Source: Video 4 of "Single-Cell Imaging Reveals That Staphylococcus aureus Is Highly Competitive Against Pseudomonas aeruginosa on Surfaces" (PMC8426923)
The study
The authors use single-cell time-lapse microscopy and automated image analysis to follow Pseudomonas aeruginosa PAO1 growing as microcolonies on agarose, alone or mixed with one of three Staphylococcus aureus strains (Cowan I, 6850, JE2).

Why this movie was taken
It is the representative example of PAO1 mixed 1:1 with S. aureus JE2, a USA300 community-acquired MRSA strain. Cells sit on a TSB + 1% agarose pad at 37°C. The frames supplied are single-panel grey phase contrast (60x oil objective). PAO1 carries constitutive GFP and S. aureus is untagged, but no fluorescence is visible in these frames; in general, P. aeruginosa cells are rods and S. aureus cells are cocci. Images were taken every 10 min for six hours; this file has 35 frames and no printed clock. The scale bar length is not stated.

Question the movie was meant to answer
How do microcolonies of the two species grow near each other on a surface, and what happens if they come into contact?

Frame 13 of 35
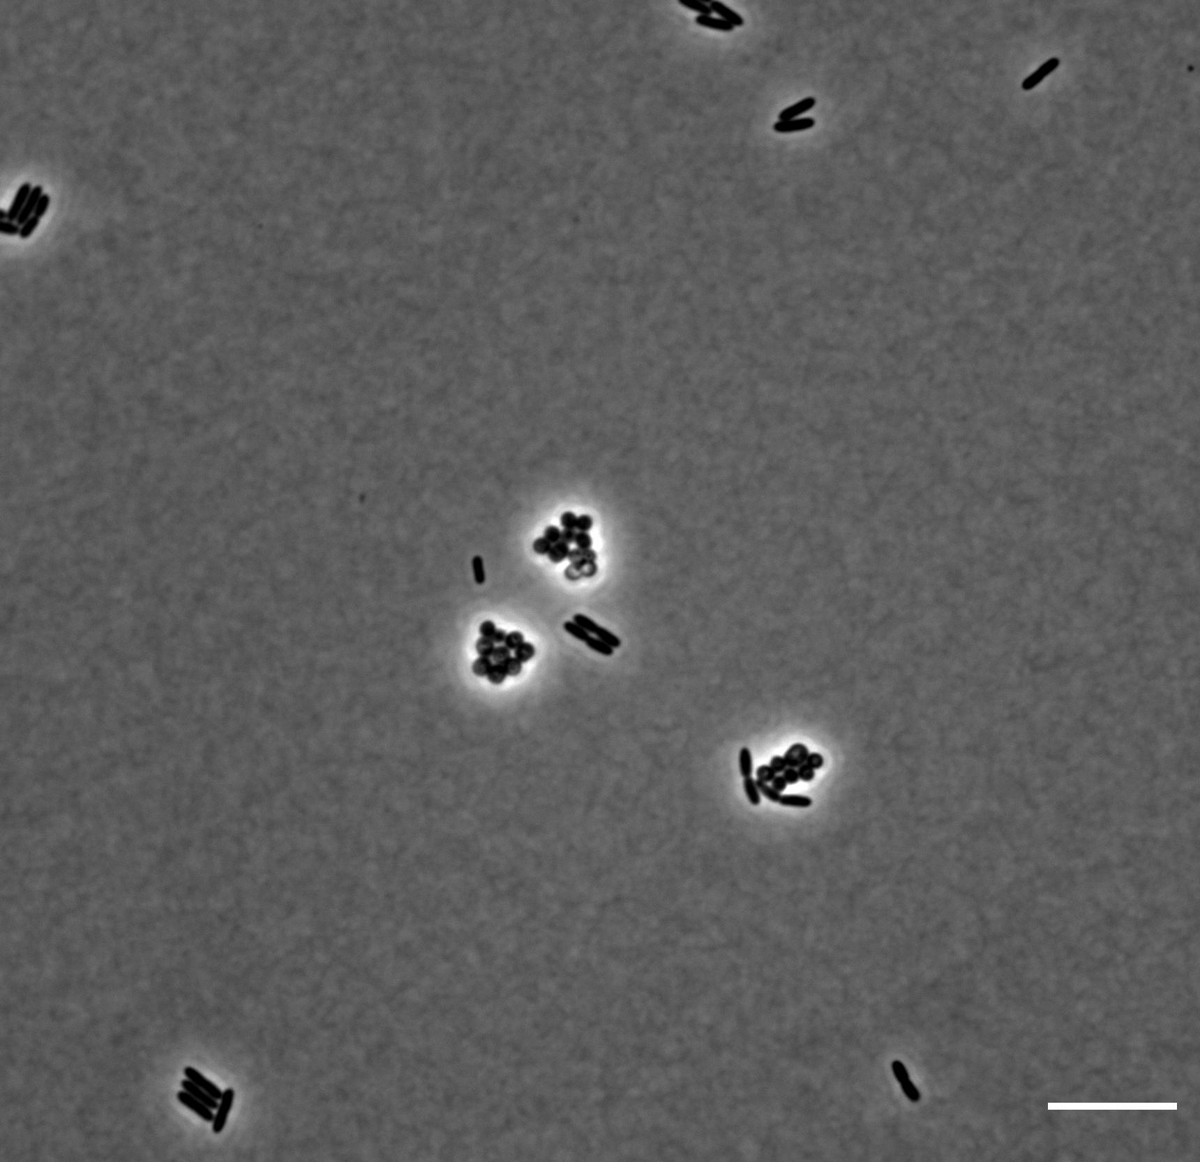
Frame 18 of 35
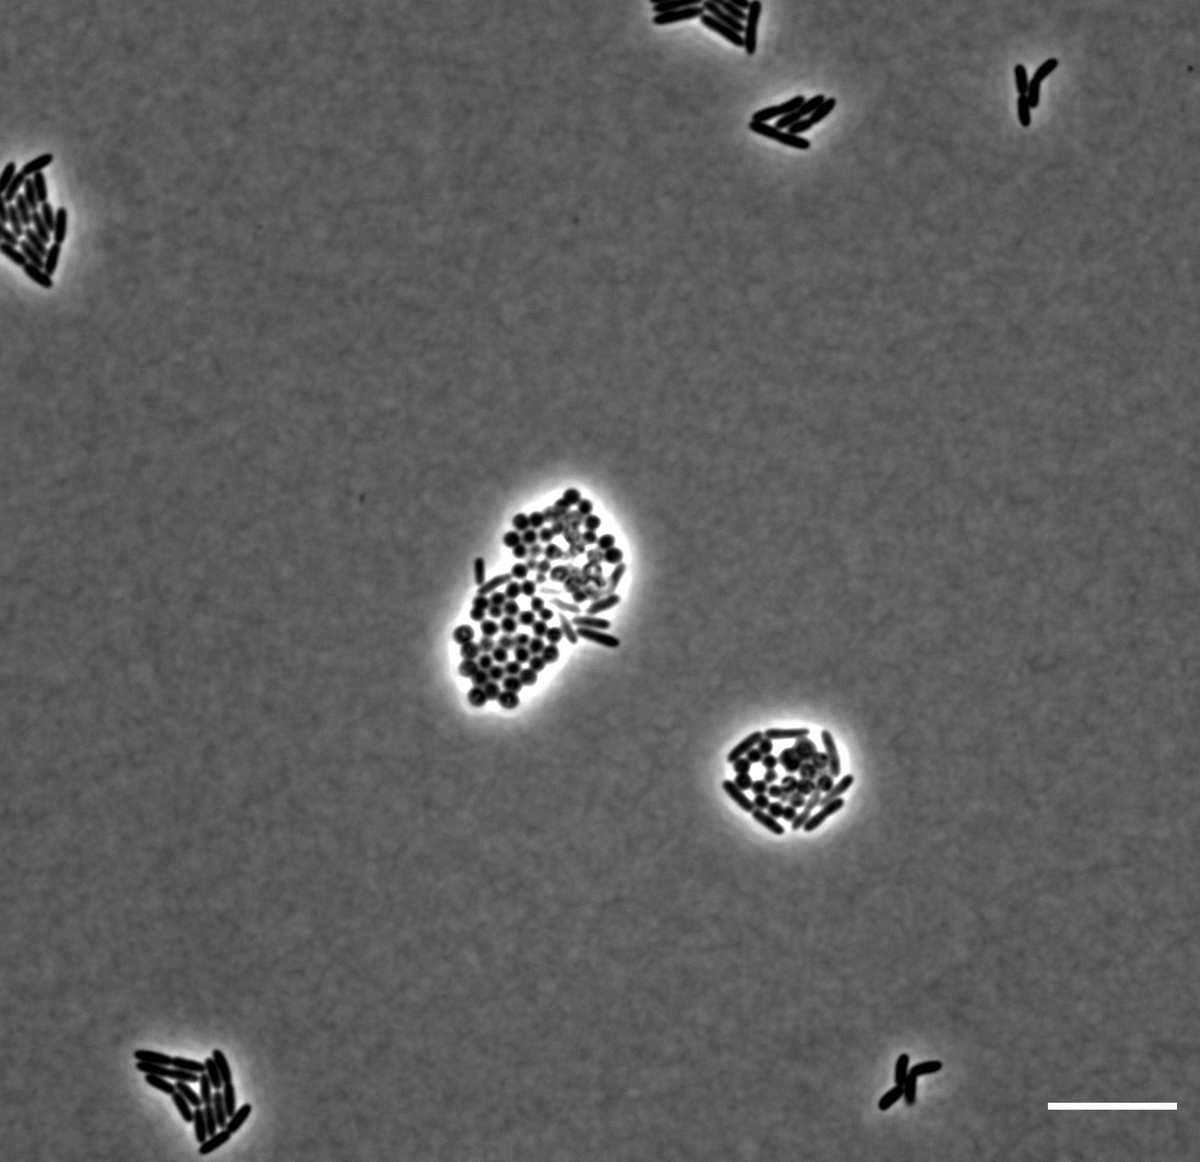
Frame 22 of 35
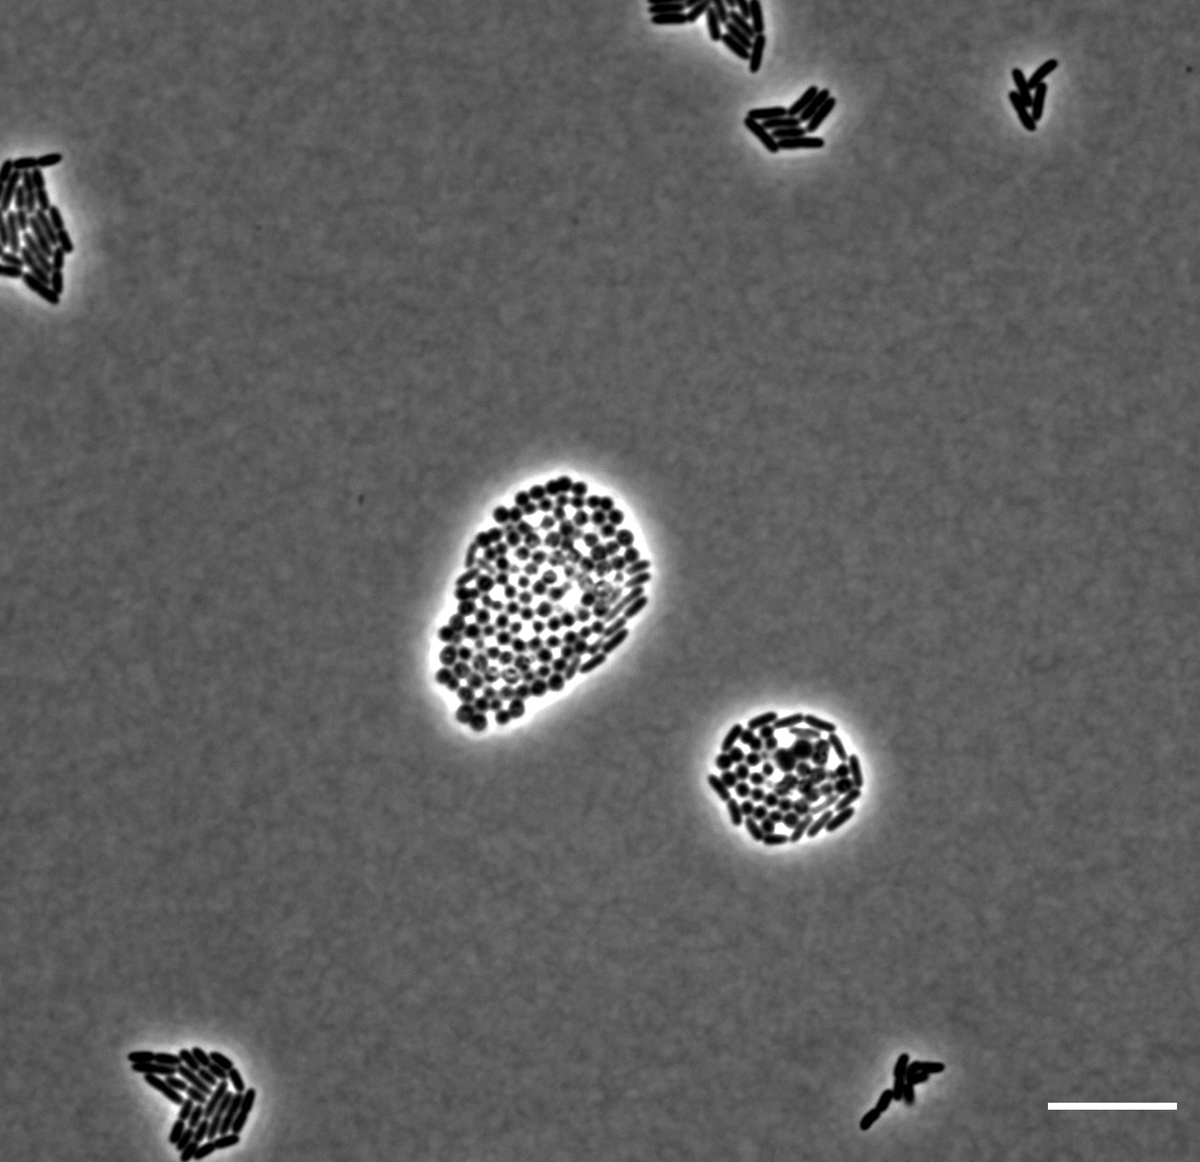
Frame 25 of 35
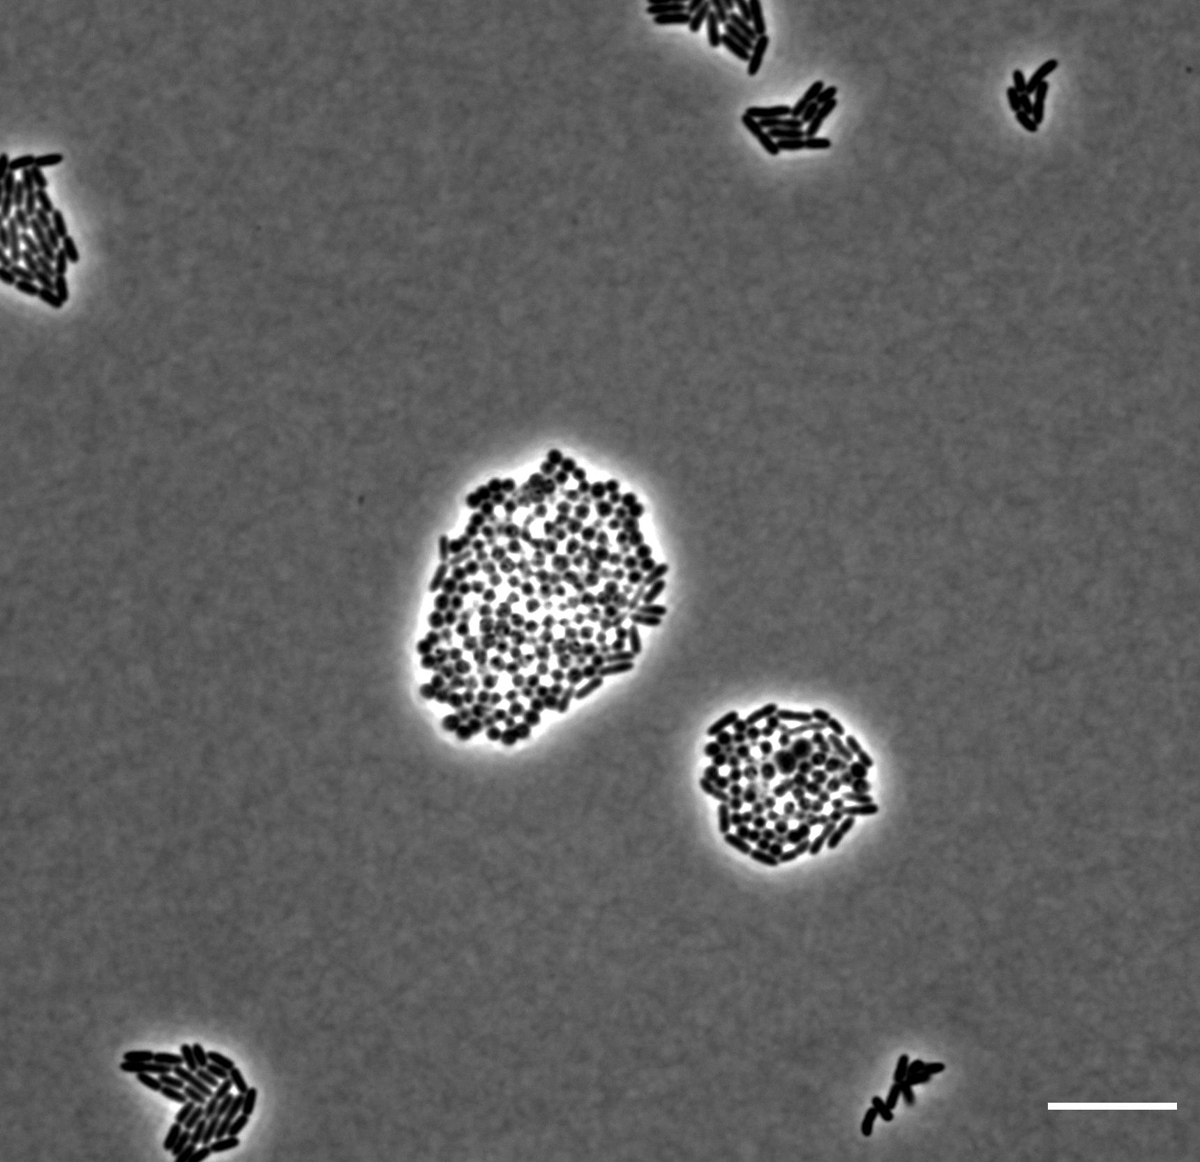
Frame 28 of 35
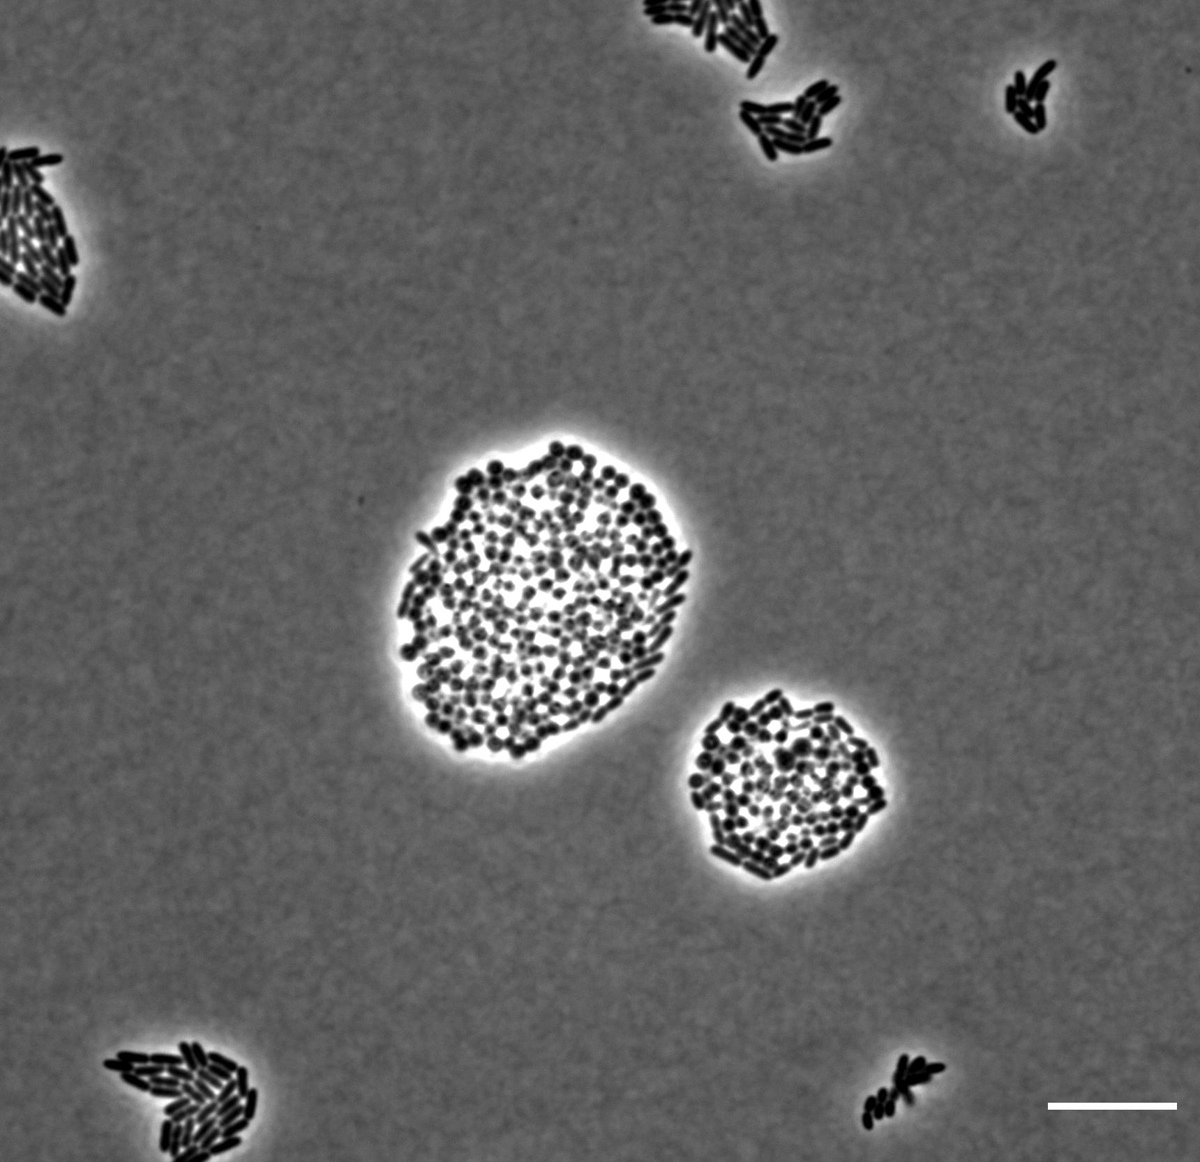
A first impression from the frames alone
Field-wide growth brake that ignores colony size; only S. aureus escapes it. Distant P. aeruginosa groups of very different size, from a handful of rods in late starters to much larger groups, slow at about the same clock time around frames 19-21. S. aureus also slows, then resumes. A brake set by local crowding should reach large groups first, so a shared cue is more likely, such as oxygen under the pad, a depleted preferred TSB nutrient, or a temperature or light event. The difference in recovery could reflect S. aureus fermenting, or the two species switching carbon source at different rates. A companion movie of PAO1 alone reportedly slows at a similar time, so S. aureus is not required.

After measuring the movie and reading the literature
All Pseudomonas colonies brake at one moment
In four of four fields, all 17 measured Pseudomonas groups growing apart from S. aureus slow to about a fifth of their growth rate or less at nearly one moment per field, even when S. aureus is absent; running out of oxygen in the sealed pad is the likeliest cause but was not tested.

What is untested comes first: no oxygen measurement or nutrient manipulation exists for these movies, and there is one field per condition. The timing is seen; the cause is inferred.

Scattered microcolonies might be expected to slow one at a time, the largest first. In the JE2 movie, six P. aeruginosa groups apart from the mixed colonies, from four rods upward, leave exponential growth together, at frame 18.85 with a standard deviation of 0.31 frames, although their areas differ 4.6-fold. A size threshold would have spread the brakes over about 7.6 frames. Doubling time rises from about 34 to about 200 min, and rods keep dividing into shorter cells. Across all four movies, 17 of 17 measured groups brake, to 7-24% of their earlier rate, including 4 of 4 in P. aeruginosa alone. Size is not wholly irrelevant: larger groups brake a fraction of a frame earlier in all four movies.

S. aureus also slows. Two JE2 mixed colonies pause near frames 20-22 and return to about half speed; two Cowan I colonies keep about half; two measured 6850 colonies fade towards zero. 'Only S. aureus escapes' is therefore too broad, and S. aureus brake times are too noisy to call simultaneous.

Oxygen loss is the likeliest cause (about 60%). A rough estimate says that the biomass needs several times the dissolved oxygen but well under 1% of the TSB. Against it, channels were cut to supply oxygen, the densest field brakes last (8.0% cover, P. aeruginosa alone), and 6850 does not carry on as a fermenter should. A scarce nutrient, a signal or a session event remains possible.

The paper's text does not describe the brake. Its supplementary cell-number curves show unmentioned kinks in some movies. Figures 1, 3, 4 and 5 and Supplementary Figures S1-S5 were not opened as images. The physiology is ordinary: P. aeruginosa in LB shifts from 30 to 168 min doubling with reductive division, and oxygen decline in sealed pads is already stated in print.

What might be worth following: the brake comes 1.8-3.5 frames earlier in 3 of 3 mixed fields. At about 0.18 ln units per frame this explains roughly 45-85% of the deficit against P. aeruginosa alone, not all of it; in the JE2 field late starting and slightly lower rates add to it. Whether S. aureus, total biomass or experiment day moves the brake cannot be told here. Brake times across the full data set, with mono and mixed pads on one slide, would decide.

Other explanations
1. A preferred nutrient or trace component runs out (diauxic shift), ~20%: fits synchrony, recovery and smaller cells; against: very little biomass for rich medium. 
2. A diffusing signal, waste product or pH change, ~10%: would be field-wide; against: low density. S. aureus inhibitors cannot be the sole cause because PA alone brakes as hard (4 of 4 groups), but they could make it earlier. 
3. Temperature, light or stage event, ~8%: synchronous; against: flat background and unequal effect on the species. Different brake times in four movies do not exclude it, since the movies may come from different sessions; cumulative GFP excitation is also untested. 
4. Local crowding or colony size as the timer: not supported (4.6-fold size range, 0.9-frame spread), though a small size effect remains (negative r in 4 of 4 movies). 
5. Segmentation, focus, repeated frames or a changed frame interval, ~2%: against, checks. A changed interval would scale both species alike; PA falls to 0.07-0.24, S. aureus to 0.36-0.50.

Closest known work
Nearest opened: PMC10134858 (passages): P. aeruginosa in LB culture goes from a 30 min to a 168 min doubling time, with reductive division and highest quorum-sensing activity at the onset of slow growth. Same: rates (here ~31-34 to ~155-200 min) and shrinking cells. Differs: liquid, one species, no single colonies. Left as new: only the single-colony synchrony on pads and its earlier time in three mixed fields. 
PMC11445780 (opened; passages): similar pad assay with six pathogens including S. aureus USA300; mean colony-area curves, most growth in hours 2-7. Differs: no shared brake time or oxygen explanation in the passages read; its figures were not viewed. 
PMC3073907 (opened; passages): says oxygen gradually declines in sealed agar-pad chambers. Same: proposed cause. Differs: mycobacteria, no brake in the passages read. 
PMC8426923: source paper, above. 
PMC11389416: title and opening only; confocal co-culture of the two species, on attraction and antagonism.

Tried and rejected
Size-set brake (4.6-fold range, 0.9-frame spread), though a slight earlier brake in larger groups remains. Brake needing S. aureus (4 of 4 PA-alone groups brake). Frame-interval change, repeated frames, focus or light step. One clock time for all experiments (18.9 to 22.4). One density threshold (2.6-8.0% cover at the brake). Total dark-pixel area dropped because cells pale in large colonies. Closed outlines for JE2 are affected by merging at frames 16-19, so hulls were added. Searches found no paper reporting this brake. My first draft overstated the cost of an earlier brake (1.5- to 2.2-fold); corrected to 1.4- to 1.9-fold.

